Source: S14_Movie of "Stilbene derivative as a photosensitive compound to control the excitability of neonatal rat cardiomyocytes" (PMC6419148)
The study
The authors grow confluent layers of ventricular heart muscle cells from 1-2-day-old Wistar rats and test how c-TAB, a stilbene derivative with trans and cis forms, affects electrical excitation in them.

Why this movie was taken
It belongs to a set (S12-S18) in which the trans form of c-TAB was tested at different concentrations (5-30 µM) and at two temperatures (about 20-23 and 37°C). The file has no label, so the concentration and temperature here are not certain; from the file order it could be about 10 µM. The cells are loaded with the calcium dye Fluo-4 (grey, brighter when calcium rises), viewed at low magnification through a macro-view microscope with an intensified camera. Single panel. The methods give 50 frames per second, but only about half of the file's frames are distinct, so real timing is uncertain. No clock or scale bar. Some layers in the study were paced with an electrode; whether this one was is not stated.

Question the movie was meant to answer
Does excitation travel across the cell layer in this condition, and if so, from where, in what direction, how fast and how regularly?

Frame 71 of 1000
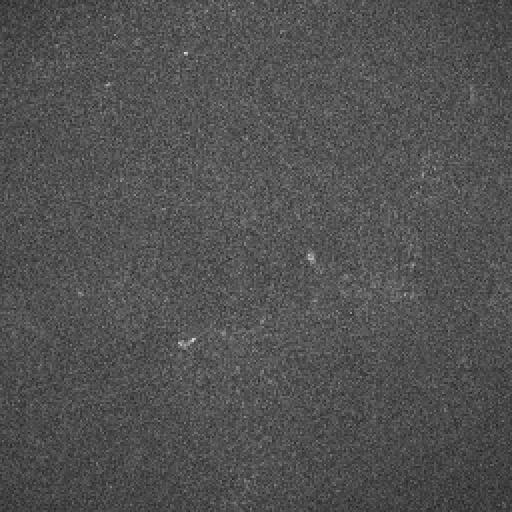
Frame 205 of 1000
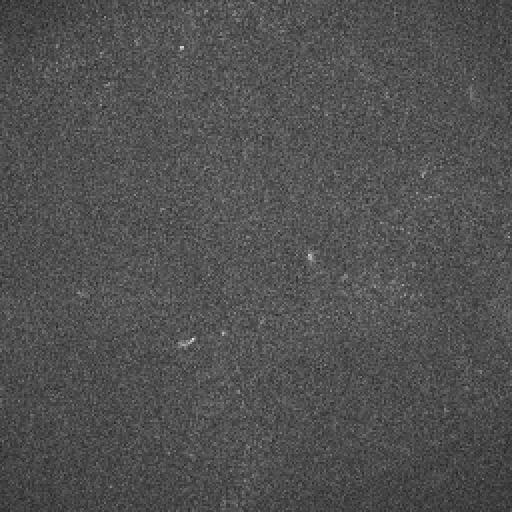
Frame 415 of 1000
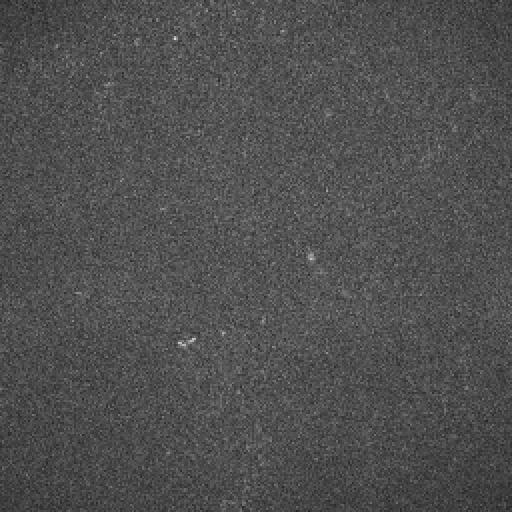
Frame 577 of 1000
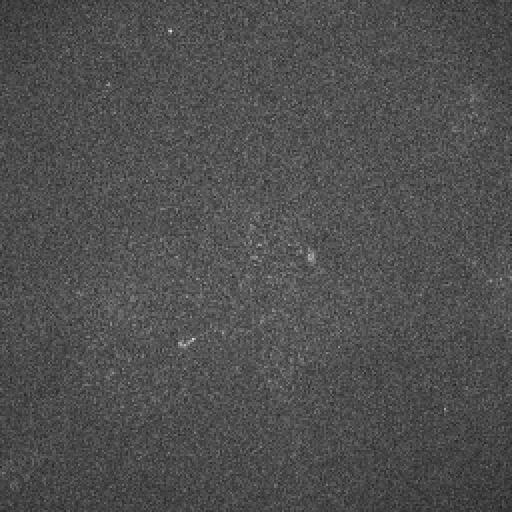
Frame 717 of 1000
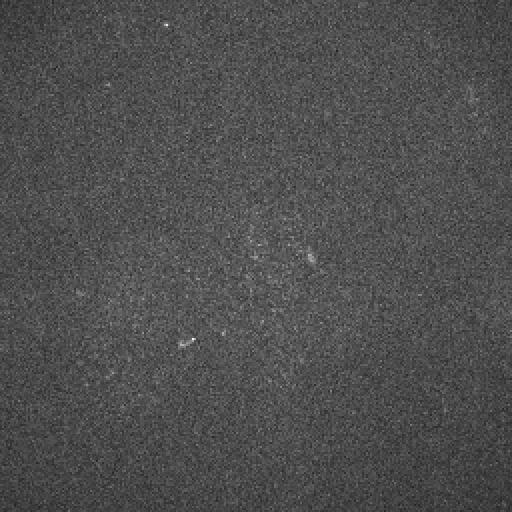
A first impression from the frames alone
Stable 2:1 response beside 1:1 tissue, with less regular timing than the main path. Cells right of and below the central spot are raised near frames 65, 207, 351, 490, 625, 767 and 907 and quiet on the beats between. Lower-right cells fire on all 14 turns in the kymograph. On firing turns activity then moves toward the right edge (frames 371, 514, 799, 941). From the times recorded in the notes, the band's intervals run from about 135 to 144 frames, while the main path varies by one or two frames. More scatter would fit cells captured only just above threshold. Transients on the lower-right line fill only about a third of the cycle, so if band transients are as short, slow calcium decay alone would not explain the skipped beats. Lasting refractoriness or weak current supply at the border (source-sink mismatch) then becomes more likely; trans-c-TAB could promote either. Half-rate firing on the right in S12 and S13 points to a local tissue property.

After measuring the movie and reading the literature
Heart-cell layer's right side skips alternate waves
In this one heart-cell layer a circulating wave excites most cells on every turn, but a strip on the right answers only about every second turn, and a similar strip is already there before any drug is added, so the drug is not needed for it.

A heart-cell layer driven faster than part of it can recover will drop beats there. Does the right side of this layer do so, and is the drug the reason?

The mechanism cannot be fully tested: there is no voltage signal, no controlled pacing, and one culture only. What can be seen is clear. Most of the field is excited every 69.85 file frames by waves circulating around two cores of opposite sense. The band right of and below the bright spot fires on 7 of 14 turns, at the frames first listed, while lower-right cells fire on 14 of 14. On 0 of 6 skipped turns does the band show a small transient, so calcium alternans is unlikely there. Its timing is more scattered: interval SD 3.3 frames against 0.55 on the main path, from six intervals.

The strip is not one unit. An upper entry takes the turns that the band skips, 7 of 7 events each. Farther right, intervals are irregular (106-177 frames), and once a front enters the band from the right. Between the entries small transients do occur on 'skipped' turns. Scatter is thus not specific evidence for near-threshold capture, and transients last longer than the reader supposed.

The supplement gives S14 as 10 µM at 37°C and S12 as drug-free control. A near half-rate strip covers 17.3, 15.6 and 15.8% of the field at 0, 5 and 10 µM. The drug is therefore not required and did not enlarge it.

Several results limit the reading. In S12 the right side runs slightly faster than exact 2:1, about 108-111 frames against 113, with drifting delay, so a partly independent source there is possible. In S13 the upper entry follows the edge in 8 of 8 events but changes parity once. In S15 the band leads in 3 of 4 paired events, so it does not test capture from the main path. In S16 the right fires more often than the left. A drug effect on the band itself also remains open: it mostly followed at 5 µM but took half the turns at 10 µM, while the rotor core moved.

The paper's text, Figures 3, 4 and 5 and the supplement mention neither half-rate tissue nor reentry in these layers. Block of every second wave beside a rotor is known from a model. What remains is a live, single-culture example with opposite-turn entries, and a warning that this dose series was recorded in a layer with reentry and a border that already dropped beats.

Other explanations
1. Calcium alternans without block (5% for the band): 0 of 6 skips show a transient. Against excluding it everywhere: small events between the two entries. Needs voltage dye.
2. Partly independent right-side source or reentry, beyond view (15% in S14, 30% in S12): for, the drift from exact 2:1 in S12, irregular right-edge intervals, and the front entering the band from the right at ~575-625 in S14. Against in S14, 7 of 7 events at each entry follow the edge in fixed parity.
3. Block caused by trans-c-TAB (5% as sole cause): strip present in control and no growth in area. A modifying effect is open: the band mostly followed at 5 µM (period 62, two dropped beats) and took 7 of 14 turns at 10 µM despite a slower period. But the control also skipped irregularly (57, 170, 115, 107, 180, 112, 91), and the rotor's right core moved between S13 and S14.
4. Noise or dim-edge artefact (<1%): signal-to-noise 14.8 in half-rate against 14.4 in 1:1 pixels.
5. Electrode pacing at the main rate (3%): paired windings; no electrode in view.

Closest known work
Nearest: PMC4935945 (opened), simulation of a spiral wave beside a patch whose refractory period exceeds the rotation period, where each second wave is blocked. Same: 1:2 response beside a rotor. Differs: model, and its blocked area spreads and can end the spiral; here the area is about constant in three recordings. Left as new: only a live example with two neighbouring entries taking opposite turns.
PMC11458432 (opened): paced cardiac layers with out-of-phase alternans, local block and spiral pairs. Differs: paced, and transient duration alternates rather than whole beats.
PMC3564921 (opened): reentry and wavebreaks in rat layers with myofibroblasts; no fixed half-rate strip in the passages read.
PMC11351629 (opened): Fluo-4 rat layers, spirals at low osmolality; no 2:1 in the passages read.
PMC4807758 (opened): related azoTAB slows waves, with a modest effect on maximal captured frequency.
PMC3098708: tried, not in the open collection.

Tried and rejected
One uniform 2:1 zone: rejected. Half-rate period of 144 from an early fit: not used, since event timing at both entries gives 139-140. The 14 events at bin (22,52): a site between the two entries that sees both, not simple 1:1 capture. Growth of the strip with dose: not found over 0, 5 and 10 µM. Exact 2:1 locking in S12 and S13: not supported. S15 as proof that the strip follows slower waves from the main path: dropped, since the band leads in 3 of 4 events. S12 after frame ~780 was excluded from area statistics for a layer-wide brightness dip and rise; S16 has a similar jump near 590, which may add one event to its counts. Seconds and physical speed were not computed.

